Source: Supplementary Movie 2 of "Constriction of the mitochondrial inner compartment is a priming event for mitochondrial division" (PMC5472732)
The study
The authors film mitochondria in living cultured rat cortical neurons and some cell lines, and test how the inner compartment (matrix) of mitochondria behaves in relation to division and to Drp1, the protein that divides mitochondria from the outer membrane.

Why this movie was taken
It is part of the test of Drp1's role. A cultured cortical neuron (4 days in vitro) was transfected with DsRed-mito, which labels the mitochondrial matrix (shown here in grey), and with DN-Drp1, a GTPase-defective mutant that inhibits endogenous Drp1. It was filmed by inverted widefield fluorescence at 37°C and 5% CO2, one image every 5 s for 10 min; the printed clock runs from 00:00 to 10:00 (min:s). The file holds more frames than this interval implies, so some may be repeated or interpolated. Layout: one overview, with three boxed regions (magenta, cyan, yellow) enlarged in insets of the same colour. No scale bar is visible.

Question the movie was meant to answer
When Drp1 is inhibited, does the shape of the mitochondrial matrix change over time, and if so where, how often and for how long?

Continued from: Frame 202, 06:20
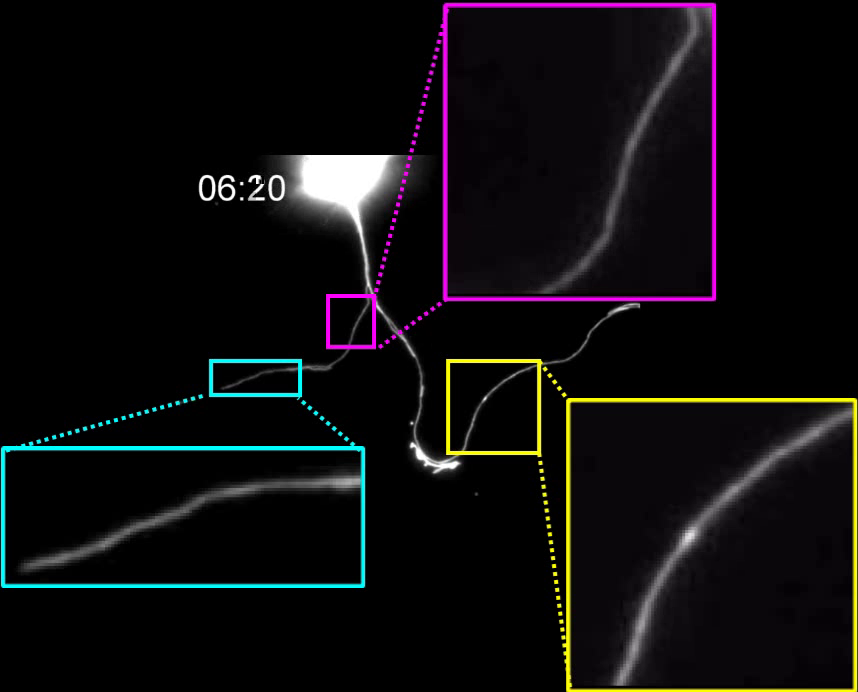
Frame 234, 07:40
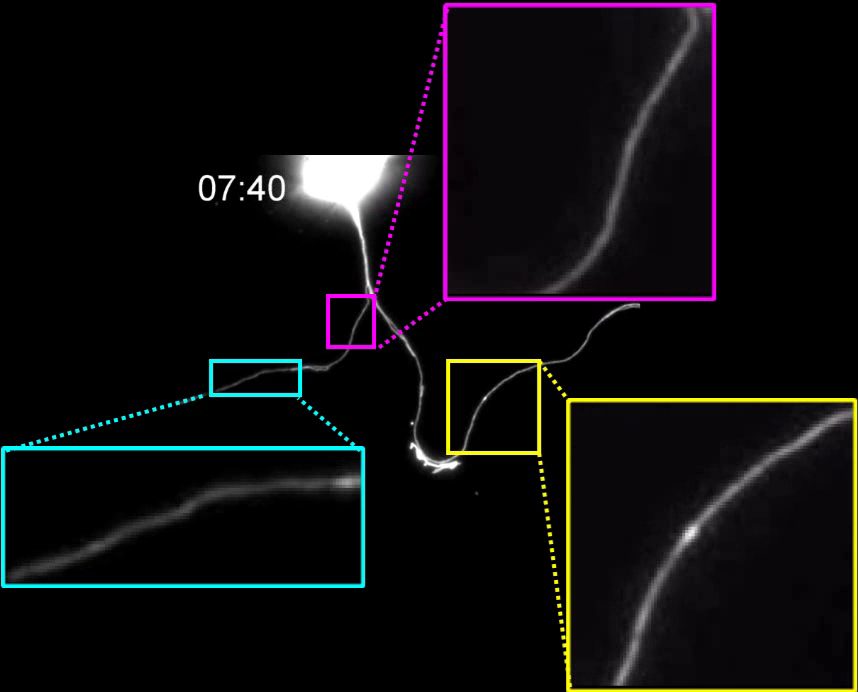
The mitochondrion in the distal thin branch extends again, while the matrix elsewhere keeps its tubular form despite Drp1 inhibition. The tip wavers until 06:30, then moves away from the soma to the edge of its enlarged stretch by about 07:00, and the overview shows little further advance by 07:40. Renewed kinesin pull would fit, though the neurite itself may be shifting. The thread stays unbroken. It looks dim and soft throughout, but that came all at once with the refocusing at 06:20 and does not deepen as the tip advances, so it does not show stretching thinning the matrix column.

Where this thread meets the paired strands, DsRed-mito forms a short, brighter segment by 07:40. It may be the overlap between two mitochondria or an early matrix swelling, and one bright end without dim bridges does not establish beading.

At the far end of the long neurite, the doubled stretch lengthens toward the soma, so the mitochondrion that came in there seems to keep sliding alongside the main thread.

The bead at the old thickening persists without spreading, strengthening the case for a stable widening or overlap. No chain of beads forms in the proximal thin branch either, so the extensive first bout remains a rare event.

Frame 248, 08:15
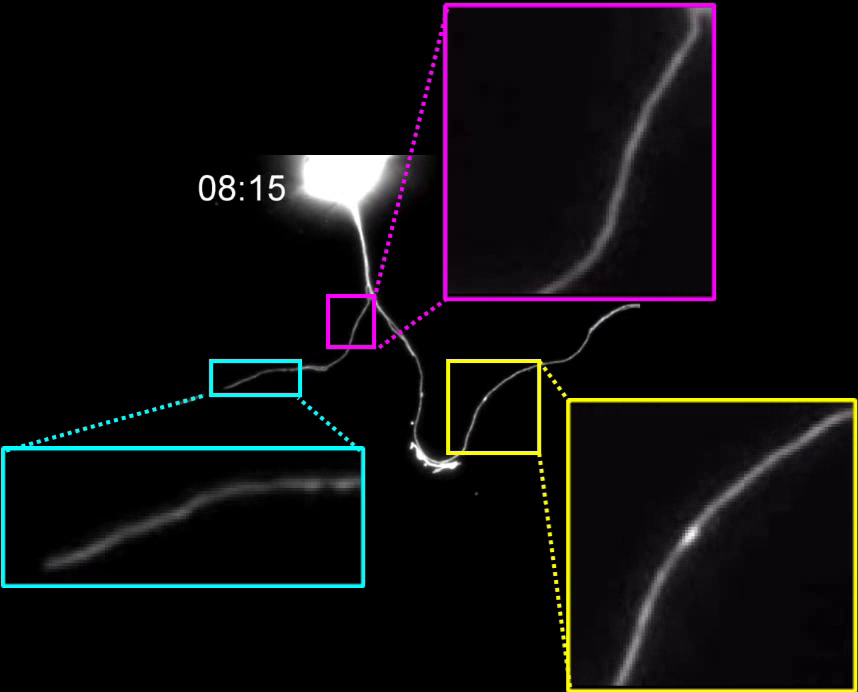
A second, weaker bout of matrix beading spreads across both branches and reverses within seconds, again with Drp1 inhibited. DsRed-mito is even at 07:50. At 07:55 small swellings appear together in the proximal thin branch, along the long neurite between soma and bend, and beside the old thickening, which also enlarges. The bridges stay clearly visible, so constriction is shallower than in the first bout. The thin branch is nearly smooth by 08:00, and the long neurite follows by about 08:10.

The shared onset, nearly seven minutes after the first, strengthens the case for a cell-wide trigger, perhaps a smaller calcium rise, and means extensive beading is not a single event as I implied at 07:40.

The distal thread again stays smooth, but its tip slides back toward the soma. Retraction starts by 07:50, before the beads appear, so beading probably does not cause it; dynein pull or recoil would fit. The bright segment at its junction breaks into faint patches, making a lasting swelling there less likely.

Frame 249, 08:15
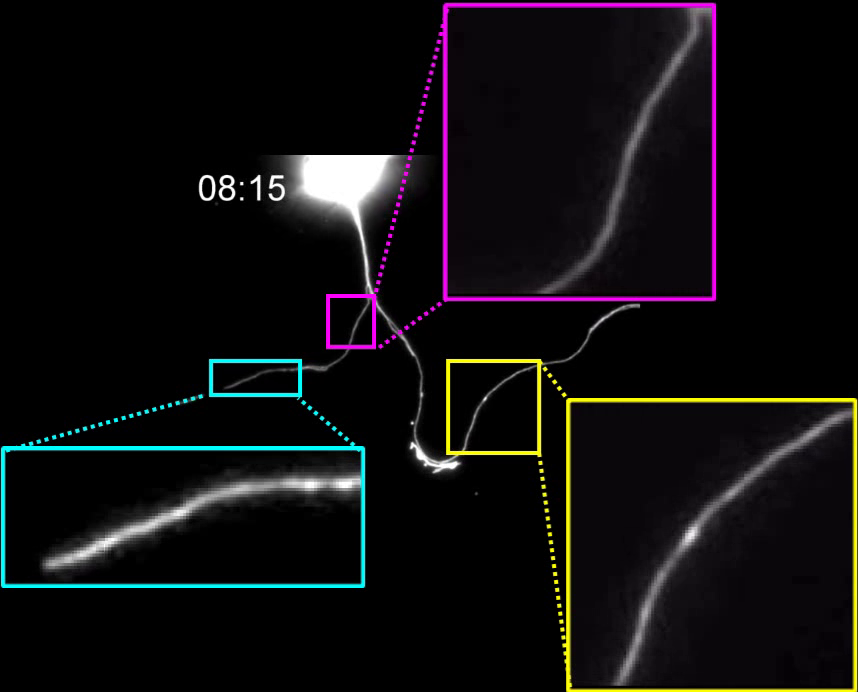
The matrix did not visibly change here: the clock still reads 08:15, and the whole distal thread brightens only in its enlarged view while the same mitochondrion looks unchanged in the overview. A display change explains this better than any gain of DsRed-mito or matrix swelling, since the tip and bends also stay where they were.

The brighter rendering does show that the distal mitochondrion's matrix runs unbroken to its tip, with only mild unevenness and no chain of beads and thin bridges, in keeping with its staying out of both bouts. At its junction with the paired strands, two brighter patches flank a dimmer gap. They could be small swellings, or the ends or overlaps of neighbouring mitochondria, and matrix label alone cannot decide.

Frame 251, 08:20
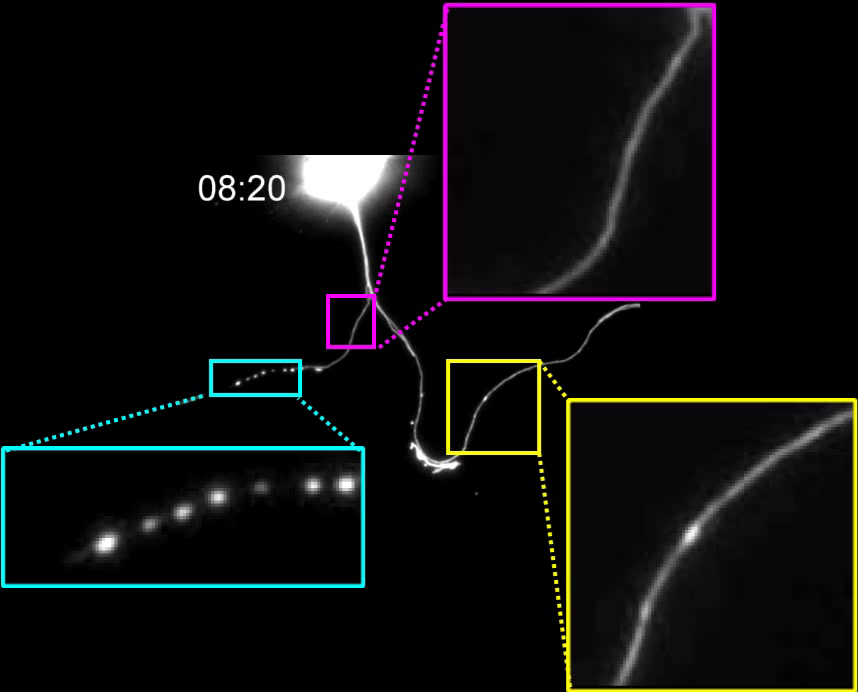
The distal thin-branch mitochondrion, smooth through both earlier bouts, now beads on its own within one 5 s interval despite Drp1 inhibition. Its matrix gathers into about seven compact beads at fairly regular spacing in the enlarged stretch, as expected of pearling in a tube under tension or internal pressure. The beads form along the thread's former path, and only a faint tail reaches toward the old tip, so content has mostly been drawn inward rather than the whole mitochondrion moving. Bridges are almost dark, deeper than in the 07:55 bout, so closure can't be excluded.

The two beads nearest the soma in the enlarged stretch sit where the brighter patches were at 08:15, so those were probably early swellings. In the paired-strand region one strand collapses into a single large bead while the other stays a slender, unbroken line continuing into the proximal thin branch. In the first bout it was the other way round. The paired strands are therefore best read as the overlapping ends of two separate mitochondria, each beading on its own timing.

The proximal thin branch stays smooth, and the long neurite gains only a slight swelling proximal to the old thickening. This favours a trigger or threshold within individual mitochondria, perhaps local calcium entry.

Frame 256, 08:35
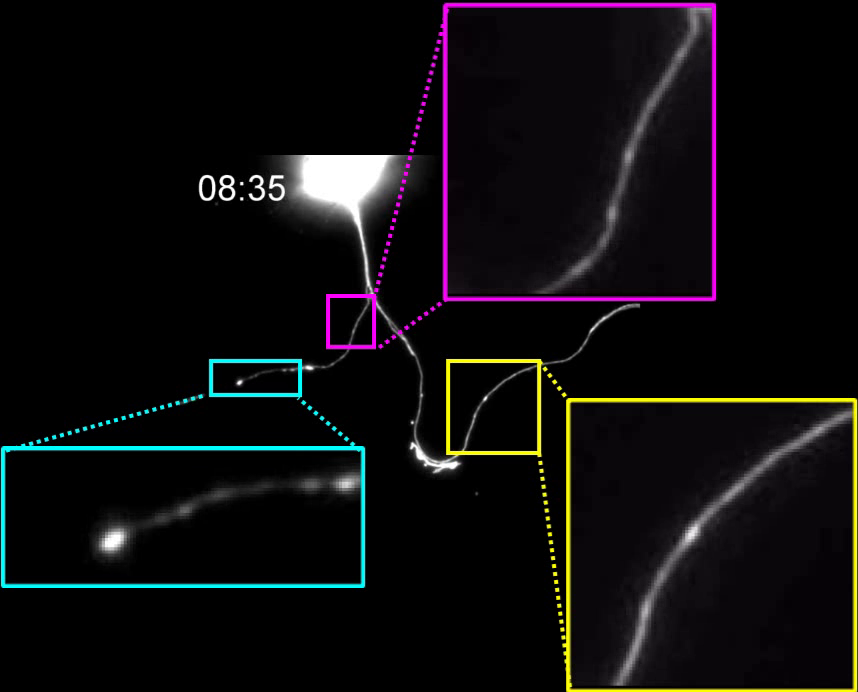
The distal mitochondrion's matrix reopens within one or two 5 s intervals, so even its nearly dark bridges were reversible with Drp1 inhibited. By 08:25 DsRed-mito refills the gaps while the middle beads dim and spread where they sit; by 08:35 they are only faint thickenings on a continuous thread. Backflow through very narrow bridges explains this more simply than refusion at every gap, although matrix label cannot exclude brief closure.

Recovery is incomplete at both ends. The bead at the free end stays large and bright, while the faint tail beyond it disappears, so the tip has probably been drawn into it. The large bead at the opposite end, beside the proximal mitochondrion, also persists and moves toward the distal stretch, out of the overlap. The matrix is thus shortening from both ends. A terminal bead can drain through only one bridge, which may keep it swollen.

At 08:35 small beads appear on unbroken tubes in the proximal thin branch, and the long neurite's old thickening and the spot proximal to it sharpen at the same time. This is a weak multi-branch bout, about as strong as the 07:55 one in the thin branch but fainter in the long neurite. The distal mitochondrion does not visibly join it.

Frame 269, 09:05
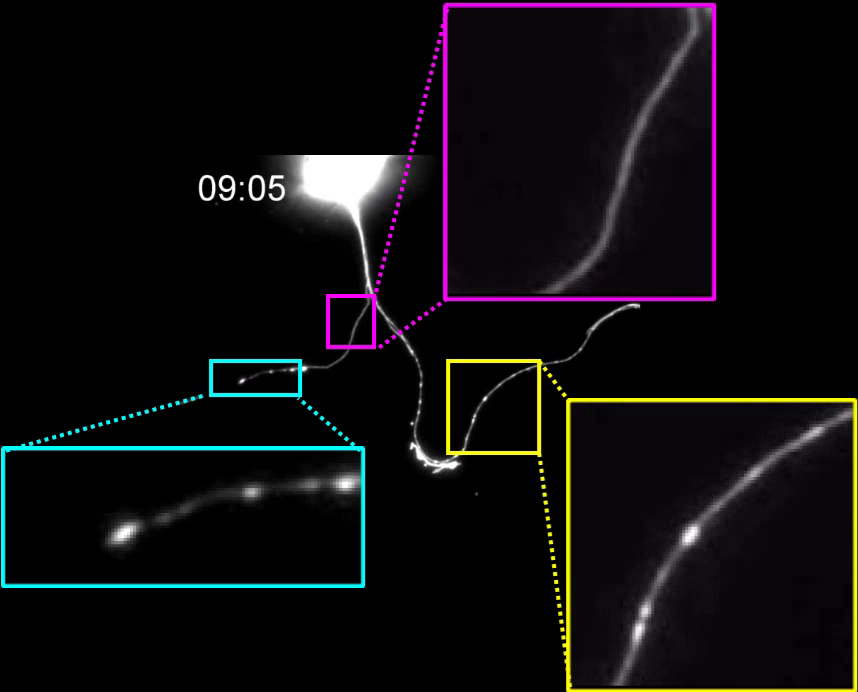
The long neurite's mitochondrion starts another bout of beading with Drp1 inhibited, this time before the proximal thin branch shows any. The weak beads of 08:35 are largely gone by 08:40 and the matrix is tubular again through 09:00. By 09:05 a close pair of beads has formed proximal to the old thickening, which enlarges, and smaller swellings appear distal to it and between soma and bend. One bead of the pair sits where the tube also sharpened at 08:35, so certain sites probably yield first. The bridges remain visible. The thin branch is still smooth, so local triggers or thresholds probably help decide which mitochondria respond, even if a signal is shared.

The distal mitochondrion keeps remodelling and shortening. Its free-end bead lengthens and tapers into the thread, consistent with slow drainage through one bridge, and the bead at its other end keeps withdrawing until it reaches the junction, leaving only one slender strand where two lay side by side. A central bead appears faintly at 08:55, weakens, then sharpens by 09:05, while a bead near the junction brightens and fades, perhaps as neighbours exchange matrix.

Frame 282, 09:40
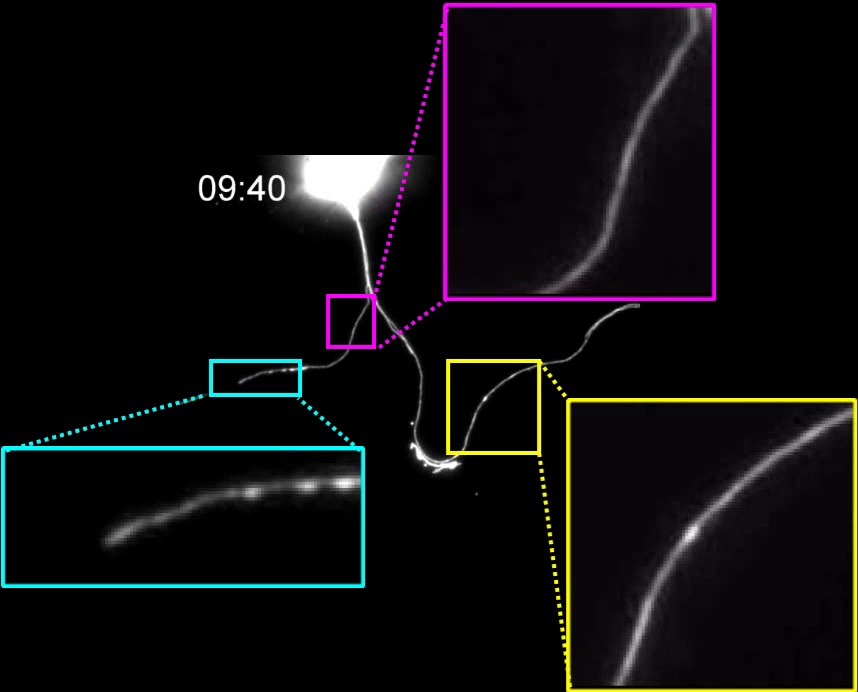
The latest multi-branch bout of matrix beading peaks and reverses within about 15 s, again with Drp1 inhibited. At 09:10 the proximal thin branch, still smooth at 09:05, carries three bright beads on visible bridges, and new beads appear close to the soma, distal to the old thickening and out to the long neurite's far end. So the thin branch joins one frame later. That short delay fits a shared signal, perhaps one spreading through the neurites or reaching different thresholds. It is the strongest bout since 01:10 and the third within about 75 s, so extensive beading has become more frequent late in the recording.

The thin branch is smooth again by 09:15, whereas beads in the long neurite fade in place and are nearly gone by 09:20, leaving the old thickening. Duration thus varies by site.

The distal mitochondrion runs out of phase, relaxing while the others bead. Its free-end bead empties into a tapered thread from 09:10, probably through its single open bridge. Three beads near the junction persist to 09:40, over a minute after its bout, so matrix there recovers slowly or overlaps the neighbouring mitochondrion.

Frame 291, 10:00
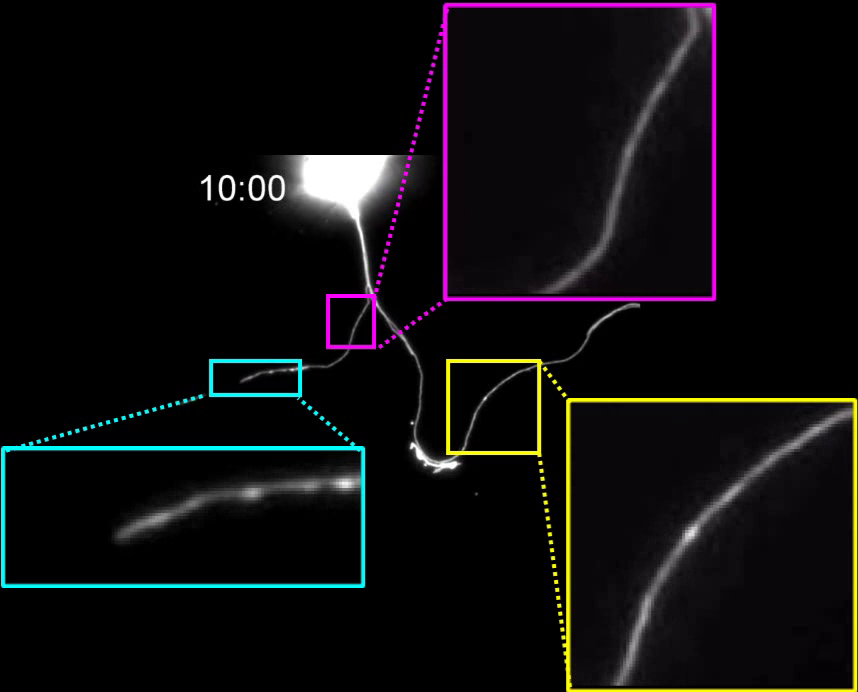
The distal mitochondrion is still relaxing slowly as the movie ends, while the rest of the visible matrix is near rest. The middle of its three lingering beads dims gradually from about 09:45 and is only a faint swelling on a continuous DsRed-mito thread at 10:00, while the outer two remain. This favours a real swelling draining slowly over a fixed overlap at the middle site. Toward the free end, a faint broad thickening develops from about 09:50 as the tip eases slightly toward the soma, perhaps because matrix collects as the thread shortens. This mitochondrion now spans about a third less of the neurite than at 08:15.

The proximal thin branch stays tubular. The long neurite has one more small event: at 09:40 its old thickening gains about 30% in content and a bead appears distal to it, and both are back to their earlier state by 10:00. Over ten minutes, the matrix showed four multi-branch bouts and several local ones, most reversing within about 5–35 s, with slower remnants. Matrix constriction therefore does not appear to need normal Drp1 activity, although residual activity remains possible. No lasting division is evident where beading occurred, but without an outer-membrane label, brief separation and the trigger remain unresolved.

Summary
This young neuron holds its mitochondria as long tubules, as expected when DN-Drp1 blocks division while fusion continues. DsRed-mito shows that the matrix is mostly a smooth tube but at times gathers within 5 s into beads joined by thin bridges. The first bout, at 01:10, hit the proximal thin branch and the long neurite from soma to far end. Beads merged and enlarged, then spread back where they sat; the long neurite was smooth by 01:35, the thin branch by 01:45. The matrix then stayed tubular, apart from one local gathering in the long neurite (04:55 to 05:25). Activity clustered at the end: a shallow two-branch bout (07:55 to about 08:10), one in the distal thin-branch mitochondrion alone (08:20), a weak two-branch bout (08:35) and a strong one (09:05–09:20). Recovery in place suggests backflow through open bridges. Inner-membrane tension or matrix volume, perhaps driven by calcium, could cause the beading, but neither was measured. At 10:00 the distal mitochondrion remains uneven and about a third shorter than at 08:15.

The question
Yes: the matrix still changes shape with DN-Drp1 present. Beading reached the proximal thin branch, the long neurite and, at 08:20, the distal thin-branch mitochondrion. Four multi-branch bouts began at 01:10, 07:55, 08:35 and 09:05, at irregular intervals, and lasted about 25–35, 15, 5–10 and 15 s. Most distal bridges refilled by 08:35, but some beads persisted to 10:00. Comparing 01:05, 01:20 and 01:45 shows the reversal most clearly.

The movie answers the shape question clearly, but Drp1's role only partly. It shows one cell, without a control or a measure of inhibition, and with only the matrix labelled, brief division and refusion cannot be excluded. The study's other movies help: in a DN-Drp1 neuron with a labelled outer membrane, matrix beads form at 20 s while the outer membrane stays continuous across the bridges, although at 600 s it beads too. In a neuron without DN-Drp1, similar matrix constrictions appear and a lasting gap follows.

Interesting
First, separate branches bead almost together, yet the distal mitochondrion keeps its own timing. Where it overlaps its neighbour, one strand beads at 01:10 and the other at 08:20. A cell-wide signal acting on local thresholds could explain this. In other cells calcium influx triggers reversible pearling within seconds, independently of the fission machinery, but mechanical force can do so too (PMC13627768). Confidence in the timing is high, in calcium as the signal low. Imaging cytosolic and matrix calcium and membrane potential together, with the uniporter blocked, would test it.

Second, a thickening in the long neurite is present at 00:00, gains matrix in most bouts and on its own at 04:55, and remains at 10:00. It may be a preferred swelling site, perhaps near an ER contact or nucleoid, or an overlap. Confidence is high for persistence, low for cause. Three-dimensional super-resolution imaging with ER and mtDNA labels would help.

Third, after its bout the distal mitochondrion draws in from both ends, its terminal beads moving toward each other between 08:20 and 09:05. Beading may pull matrix inward, or motors may act. Elsewhere movement is independent of beading: at the long neurite's far end one mitochondrion leaves before the first bout (00:55 to 01:10) and one arrives from beyond the view by 02:45. Confidence is moderate; outer-membrane and neurite labels, with motor inhibition, would distinguish these.

